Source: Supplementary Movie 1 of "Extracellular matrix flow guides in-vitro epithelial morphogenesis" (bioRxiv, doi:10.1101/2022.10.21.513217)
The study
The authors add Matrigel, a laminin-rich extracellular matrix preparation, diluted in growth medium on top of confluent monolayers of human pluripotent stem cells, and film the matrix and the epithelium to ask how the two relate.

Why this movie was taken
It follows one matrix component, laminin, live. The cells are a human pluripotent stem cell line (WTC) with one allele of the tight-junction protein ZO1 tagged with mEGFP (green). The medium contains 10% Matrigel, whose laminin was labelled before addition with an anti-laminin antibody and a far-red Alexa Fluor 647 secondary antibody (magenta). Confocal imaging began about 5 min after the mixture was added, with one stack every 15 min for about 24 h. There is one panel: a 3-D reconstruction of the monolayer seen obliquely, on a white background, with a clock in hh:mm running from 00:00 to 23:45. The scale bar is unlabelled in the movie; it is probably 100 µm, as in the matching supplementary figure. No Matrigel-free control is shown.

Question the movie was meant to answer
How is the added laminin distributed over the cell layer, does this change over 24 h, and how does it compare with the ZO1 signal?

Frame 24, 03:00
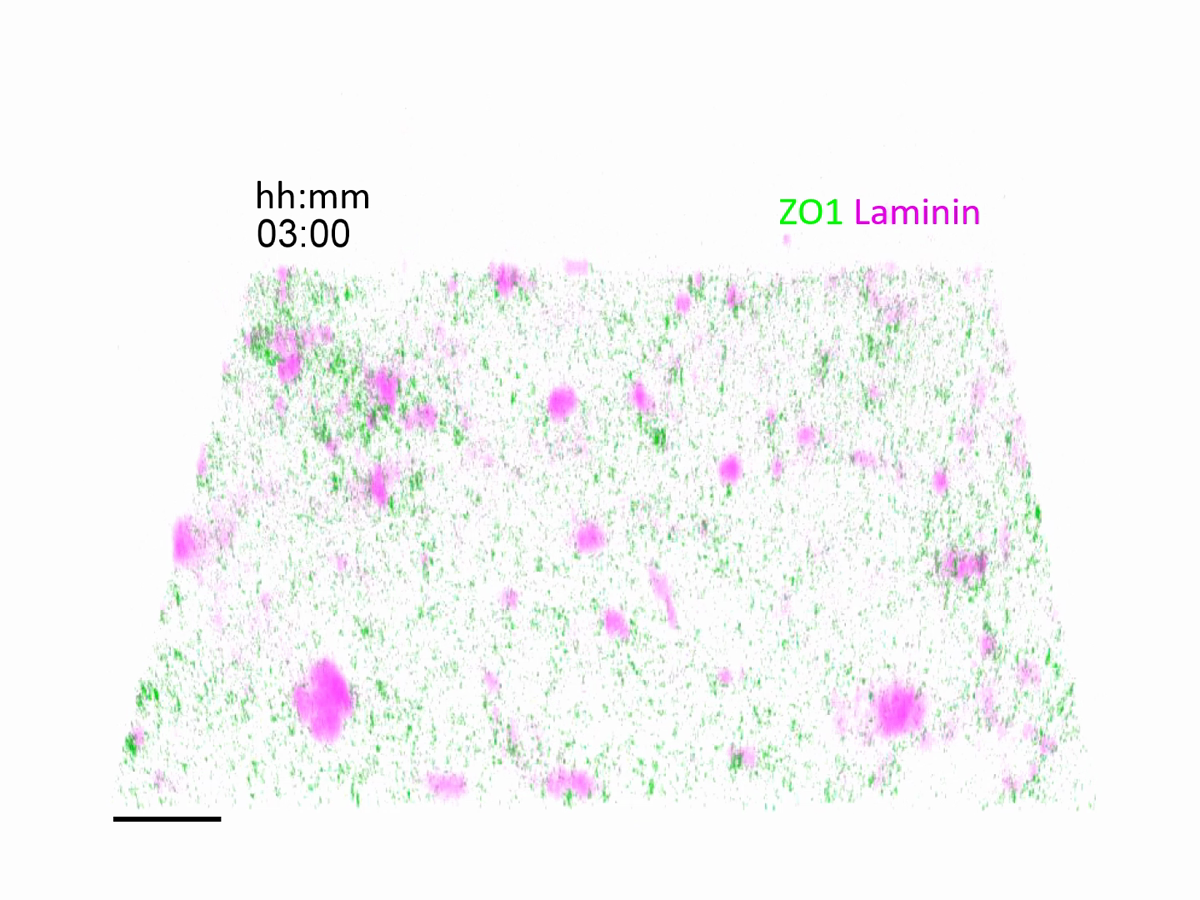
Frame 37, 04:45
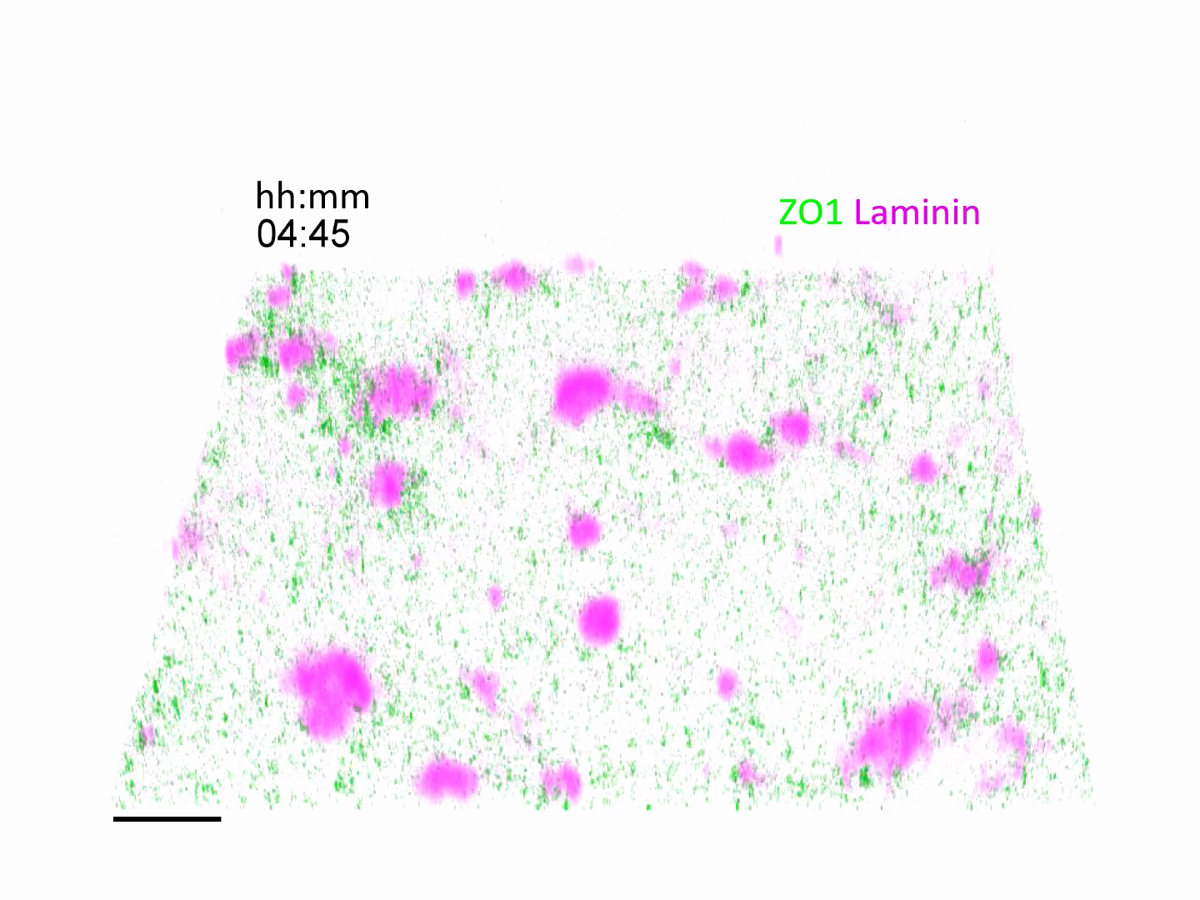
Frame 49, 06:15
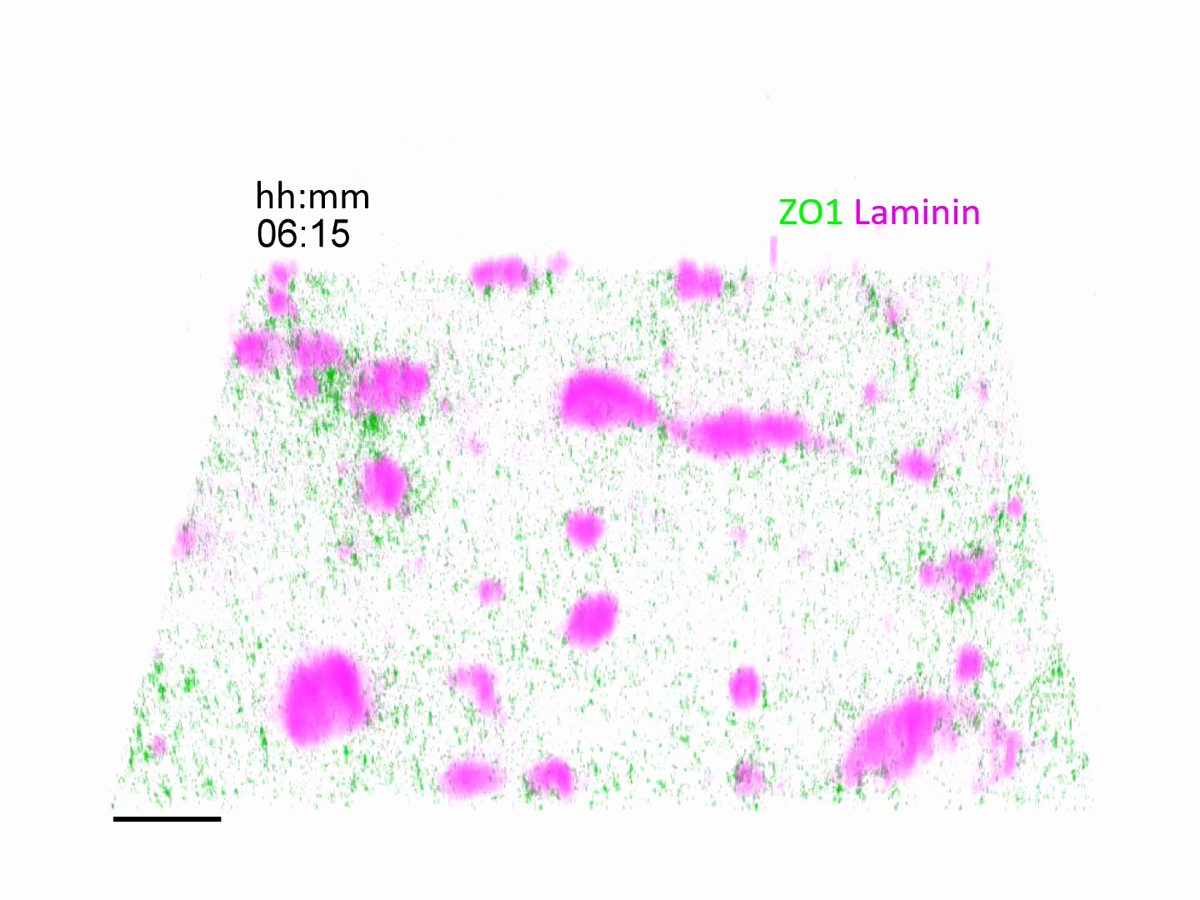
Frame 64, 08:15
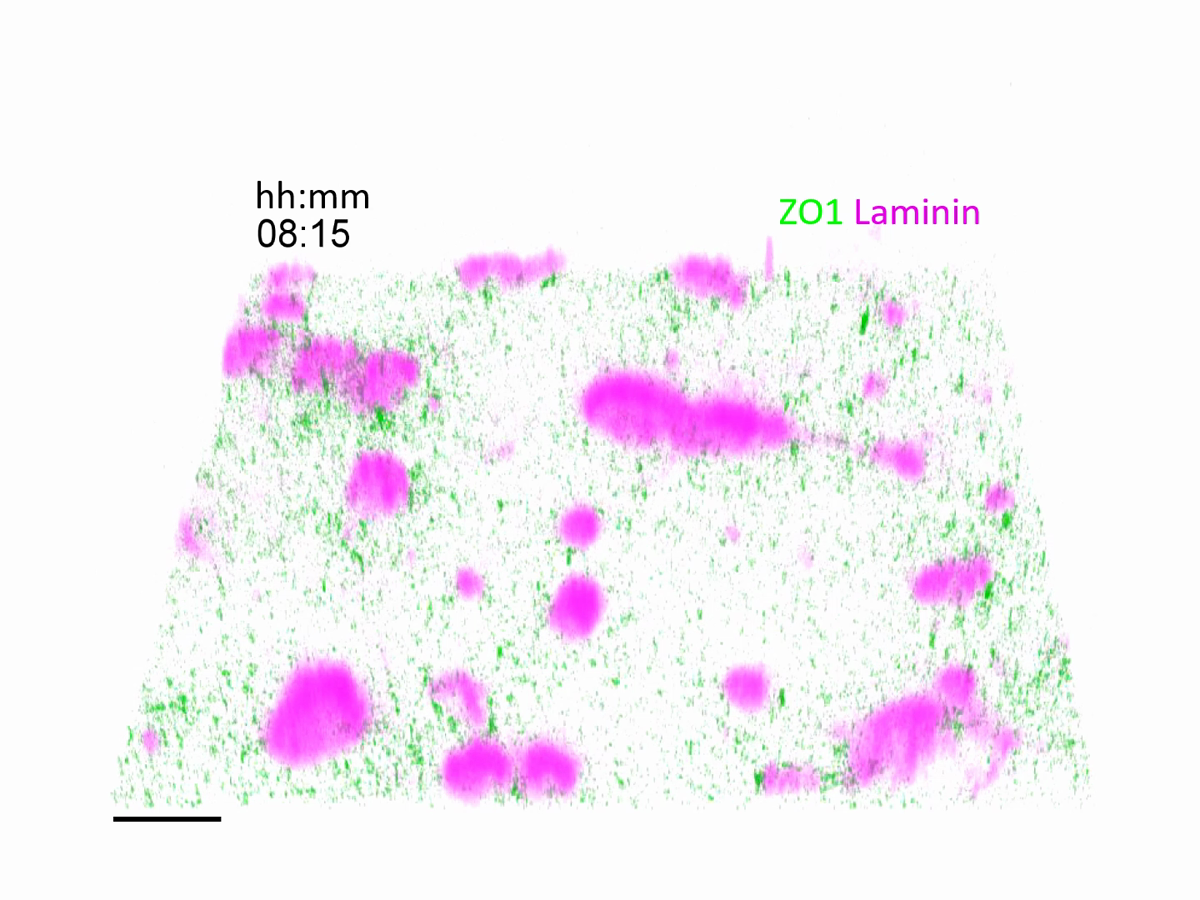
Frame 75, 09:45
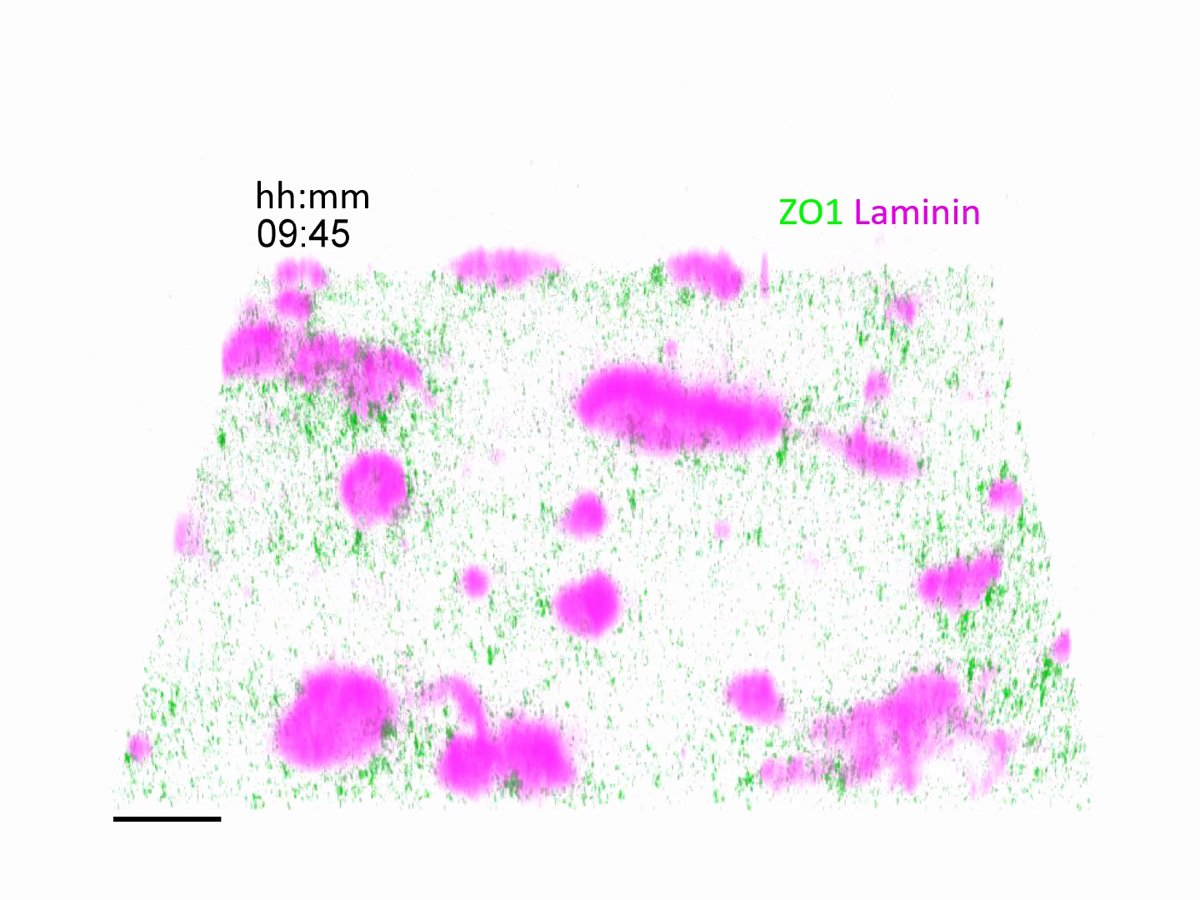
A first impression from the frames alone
Two laminin masses linked by a thin bridge converge from opposite directions and fuse. Seen: the mass and band taper toward each other with a faint bridge between them at 06:15. Their outer ends then both move inward, contact is broad by about 07:15, and one long mass exists by 08:15. Opposite movements exclude uniform drift as the cause. Inference: the bridge carries tension, from cell traction on shared matrix or from contraction of the laminin network.

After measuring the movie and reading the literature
Two laminin deposits converge and fuse on stem cells
In one measured pair, two clumps of added laminin on a stem-cell sheet moved toward each other and became one; the paper's cell-driven matrix flow is the likeliest cause, but the cause was not tested here and nothing shows that the thin bridge pulled them together.

When Matrigel is laid over a human stem-cell sheet, its laminin gathers into clumps. The first reader saw two clumps approach across a thin bridge and fuse. For this one pair (1 of 1 measured, one movie) the pixels confirm it. Between 6:15 and 8:15 the left clump's outer edge moved inward from 49 to 72 px and the right clump's from 301 to 287 px, while the lowest signal between them rose from 2.7 to 33. They are two objects at 6:30 and one from 6:45. ZO1 registration drifted 0 to 6 px left in that time, so drift cannot explain the left clump; the right edge's late shift is within the spread of other deposits, but its peak had already moved 20 px inward by 6:15 against little drift. Growth contributes: rendered laminin on the line rose 39%.

The cause is untested. No bridge was cut, no inhibitor used and no cell-free laminin filmed in this assay. A bridge under tension is not needed to start the motion: both sides were approaching at 3:30 to 5:30, when the gap was empty at display sensitivity. Another bridged group still shows an opening many hours later. One measurement favours tension: the left rear edge retracted 18 px in 45 min just as the gap closed. But other deposits also shifted then, and that edge later moved outward again.

The likelier account is the source paper's own: cells sweep matrix over their surface toward collection points at up to 0.3 um/min, an effect lost without cells or after blocking contractility or microvilli. This supports the cell-traction half of the reader's inference by analogy only. A ZO1-dense spot does lie between the clumps from the first frame and is later covered, but that it attracted them is inference. The gap closed about 28 px from it, its signal fell before cover, and across the field early ZO1 spots were covered by 23 h no more often than area predicts (4 to 6 of 14, about 4 expected).

Supplementary Figure 2 shows this field with separate masses at 6 h and one at 12 h, while the text never describes clumps merging. The nearest other papers opened concern tethers between contracting cells in collagen (PMC11244807) and merging cell clusters (PMC8016639). What is left as new is small: one measured case of neighbouring laminin deposits converging and fusing within a reported flow. Three more joinings in this movie were seen by eye but not tracked, and none could be tested in the four other movies.

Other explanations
(1) Bridge under tension or laminin-network contraction as the main driver: about 17%. For: the left rear edge retracted fastest while the gap closed (49 to 67 px in 6:30-7:15, against 6 px in the preceding 1.75 h; 1 of 1 pair). Against: approach precedes a detectable bridge; the band's peak is static after 6:15; other deposits also moved 15 px or more in 6:30-7:00; the front-left arch still leaves an opening many hours later (1 of 1 other bridge viewed closely). A thin strand also has an ordinary reading: the paper reports Matrigel bundles projecting radially from domes. No recoil test exists. (2) Underlying domes or cell patches merge and carry the laminin: about 12%. Against: one ZO1 spot stayed fixed before contact; but cells under the masses are hidden and the spot cannot be followed after 6:30. (3) Growth and gap filling with no movement: about 5%; growth is real (+39%), but outer edges retreat inward and the left peak shifts. (4) Drift or rendering: about 1%. All likelihoods are judgements.

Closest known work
Nearest: the source preprint 10.1101/2022.10.21.513217 (opened): same cells, matrix and convergent flow, same field in Supp. Fig. 2. Left as new: only the measured pairwise convergence and fusion of two deposits. PMC11244807 (opened, passages): contracting cells or clusters in fibrous collagen form dense tethers between them; similar bridge, but modelled collagen around contracting cells, not laminin on an epithelium. PMC8016639 (opened, passages): soluble matrix over MDCK cells directs merging of cell clusters, not of matrix deposits. Not opened, search entries only: PMC3365023 (matrix texture in early embryos), PMC5338862 and PMC7387529 (coalescence of cell aggregates). Searches found no open paper on fusing apical laminin deposits and no open published version of the preprint; coverage was limited.

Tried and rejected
Uniform drift (blob tracks and ZO1 registration): rejected. Repeated or spliced frames: regular holds, no jump in the interval. Gap filling alone: rejected by the retreating outer edges. Bridge as starter of the motion: not supported, since approach precedes a detectable bridge; undisplayed dim strands remain possible. Early ZO1 as a field-wide predictor of laminin: coverage at 23 h at chance (4 to 6 of 14), distances only loosely supportive. A first segmentation and drift script failed and were rerun. Zero-motion objects at y about 214 are legend text and were ignored.

